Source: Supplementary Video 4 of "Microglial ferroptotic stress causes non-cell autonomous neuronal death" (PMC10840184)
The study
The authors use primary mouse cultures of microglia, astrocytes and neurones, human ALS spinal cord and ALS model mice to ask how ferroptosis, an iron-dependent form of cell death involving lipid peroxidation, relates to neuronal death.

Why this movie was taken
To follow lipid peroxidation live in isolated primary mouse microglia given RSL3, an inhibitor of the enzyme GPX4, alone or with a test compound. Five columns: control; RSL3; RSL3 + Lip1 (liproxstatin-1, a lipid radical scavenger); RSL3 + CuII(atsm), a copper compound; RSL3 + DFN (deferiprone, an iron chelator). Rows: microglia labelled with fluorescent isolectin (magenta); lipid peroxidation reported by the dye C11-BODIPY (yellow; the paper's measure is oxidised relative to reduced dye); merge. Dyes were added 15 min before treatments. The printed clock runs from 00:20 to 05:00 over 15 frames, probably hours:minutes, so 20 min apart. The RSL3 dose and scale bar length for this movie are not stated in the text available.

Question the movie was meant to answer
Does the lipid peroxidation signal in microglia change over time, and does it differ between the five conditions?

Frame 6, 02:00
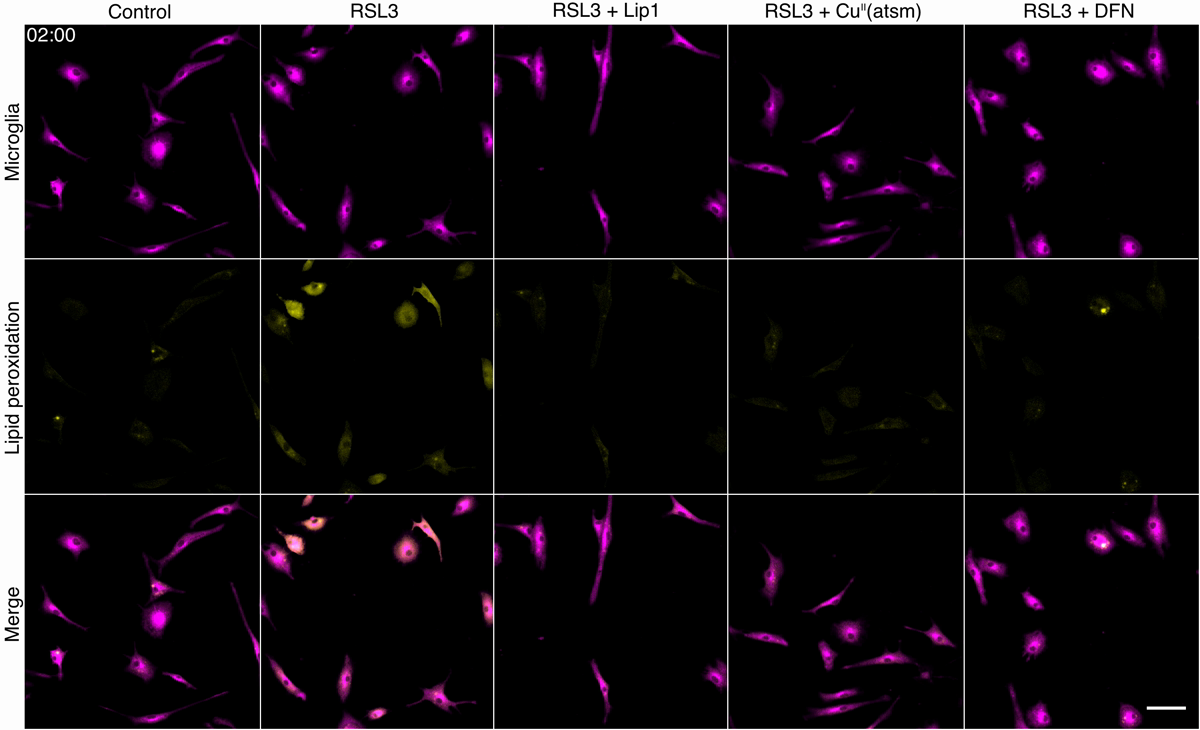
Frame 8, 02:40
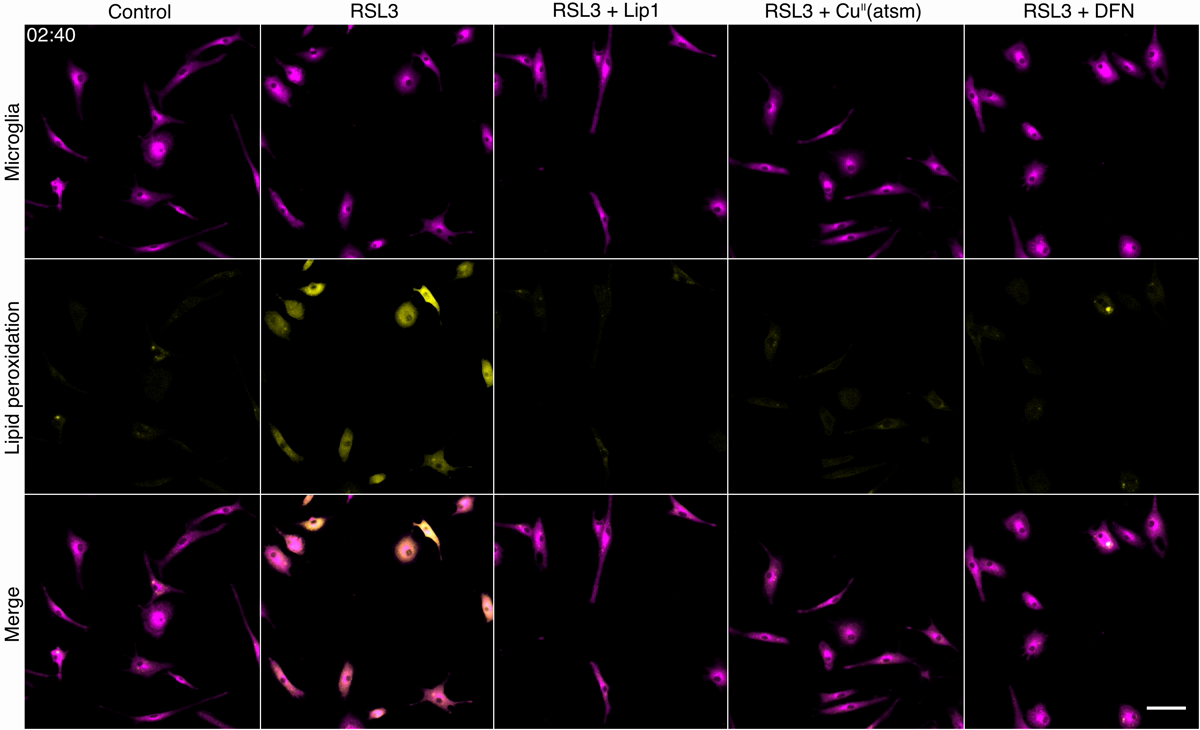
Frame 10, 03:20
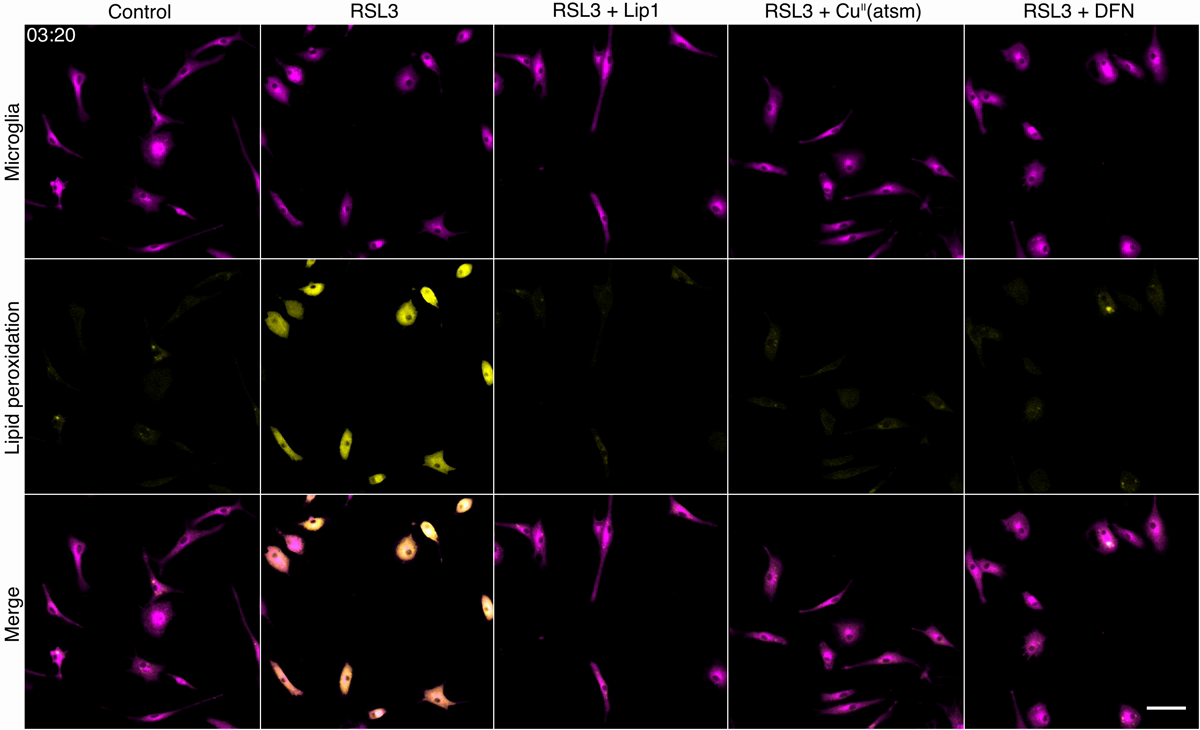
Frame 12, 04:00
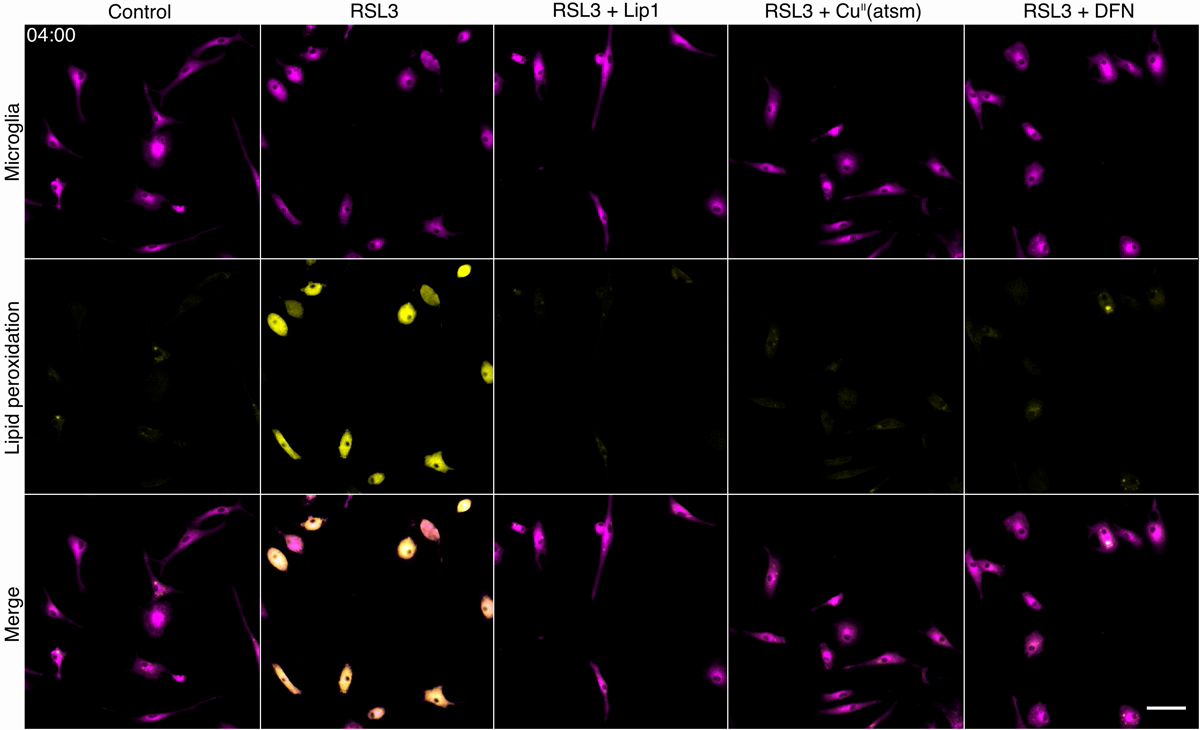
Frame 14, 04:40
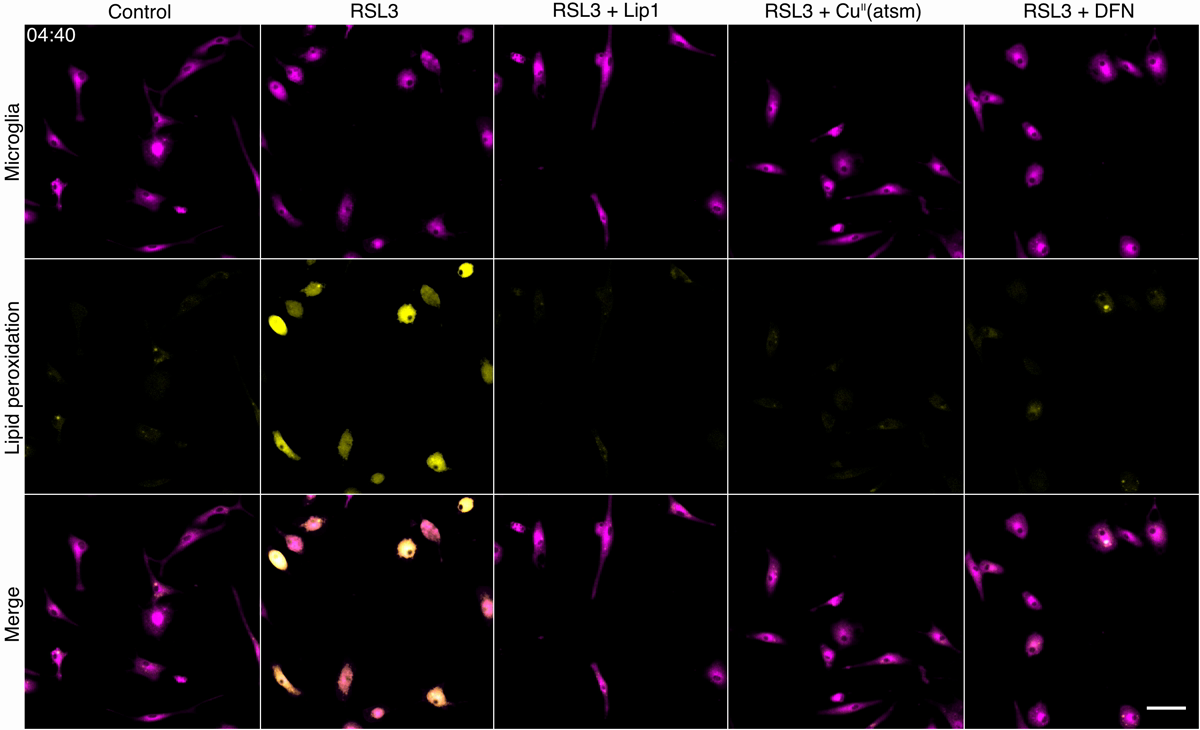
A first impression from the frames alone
C11-BODIPY signal falls after its peak, and several fading cells grow isolectin-labelled balloons. Frames: many RSL3 cells brighten, then dim and turn mottled while neighbours under the same illumination still brighten. From 04:20 several dimming cells have faint isolectin-labelled balloons, seen in no other arm. Known: balloons precede rupture in ferroptotic mouse macrophages (PMC10987646). Inference: membrane failure may release oxidised dye or admit fresh reduced dye, so a late endpoint would score the most damaged cells as less peroxidised.

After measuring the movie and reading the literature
Dying microglia lose lipid-peroxidation signal as they swell
In one field of microglia given the ferroptosis inducer RSL3, eight of twelve cells first brightened with a lipid-damage dye and then lost 42-71% of that signal, usually around the time they stopped shrinking and began to swell, so a late reading could make the furthest-gone cells look less damaged.

What is missing comes first: no membrane-impermeant dye was imaged, this movie shows no separate dye channels, and the supplementary figure pictures could not be opened. The cause of what follows is inferred.

In one field of isolated mouse microglia given 2 uM RSL3 (dose), cells contract while their lipid-peroxidation signal climbs; then most stop contracting, enlarge, and fade. Eight of twelve cells lose 42-71% of peak signal by five hours. The steepest fall shares a 20-minute interval with the steepest growth of the isolectin outline in nine of twelve. Three do not fit: one swells for about 40 minutes before dimming, one leads by a frame, one has not swollen. Some others peak slightly before or after growth starts, so the order is unresolved. Five of twelve cells grow pale isolectin lobes nearly free of yellow; two strong faders do not. By eye the lobes are absent from the other arms, but an automatic score could not confirm this.

Bleaching or lamp drift would not let neighbours brighten while others fade. Dilution explains at most a third of the signal, since bodies grow by at most about 47%. Isolectin in the fading bodies changes far less than yellow, losing at most about 19%. The display is stated to be oxidised over reduced dye, although a fit in Video 1 shows that displayed yellow is only loosely a ratio.

The first reader proposed that failing membranes release oxidised dye or admit reduced dye. Video 1, which shows both, gives mixed evidence: from peak to trough reduced dye rises in 30 of 34 tracks (median x1.25) with oxidised dye nearly flat (x0.95), but step by step the yellow follows oxidised dye more closely. Those cells mostly do not balloon. The route is open.

The combination repeats clearly in one of four other movies: two of ten bright microglia in Video 5 round up, enlarge and lose 55-65%. Large falls are rare in Videos 1 (3 of 34) and 2 (1 of 30).

The source paper's text, legends and Figs 2 and 6 report endpoints and protection, not this fall. The sequence peroxidation, rounding, swelling bleb, breakdown with Fluo-4 loss is known in fibroblasts (PMC8167089), and ballooning in macrophages (PMC10987646). What remains is narrow: the C11 reading itself falls around swelling in these microglia, and the field mean drops late (141 to 104). Separate channels, an impermeant DNA dye and 1-2 minute sampling would decide the mechanism.

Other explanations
1. Focus loss, flattening or dilution (about 12%). Against: isolectin stays sharp, neighbours brighten, growth explains at most 32%. For: the Video 1 pixel fit shows display yellow behaves less like a true ratio at higher doses (logR coefficient -0.35, -0.13, -0.07 at 100, 200, 500 nM), so geometry may not fully cancel; mask growth inflates the timing correlation.
2. Chemical loss of oxidised dye (further breakdown or photobleaching in the brightest cells), about 12%. Against: timing with swelling; the left-edge cell holds 210-217 for three frames. For: a few cells peak before visible growth; not excluded chemically.
3. Lamp drift or whole-field bleaching (<3%). Against: asynchronous peaks.
4. Recovery of the cells (<3%). Against: swelling and lobes; but no viability marker was used.

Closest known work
PMC8167089 (passages opened): nearest. RSL3-treated NIH-3T3 cells, single-cell live imaging: C11-BODIPY ratio rises before rounding, then a single swelling bleb and membrane breakdown, with loss of Fluo-4. Same: the sequence and dye loss on breakdown. Differs: fibroblasts; no fall of the C11 ratio in the passages read (its figure panels were not seen).
PMC10987646 (passages opened): ferroptotic mouse macrophages bleb and balloon before NINJ1-dependent rupture; oxidised-BODIPY-positive fraction maintained after 30 min. Same: balloons in mouse phagocytes. Differs: no per-cell C11 fall tied to ballooning in the passages read.
PMC9008715 (listing only, not opened): ballooning as ferroptosis morphology.
Left as new: only the per-cell fall of the C11-BODIPY reading around swelling, in microglia.

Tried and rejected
Automatic balloon score: failed, control above RSL3. Nuclear contrast as a permeabilisation clock: clear in 3 of 12 cells only. Recovering an exact ratio from Video 1: display scaling and saturation prevent it. Reduced-dye influx as sole cause: supported peak-to-trough, not step by step. Bleaching and whole-field dimming: rejected. Five searches for a published C11 fall after rupture found none, but they cover titles and abstracts only. All tool calls were used, so no further test could be run.

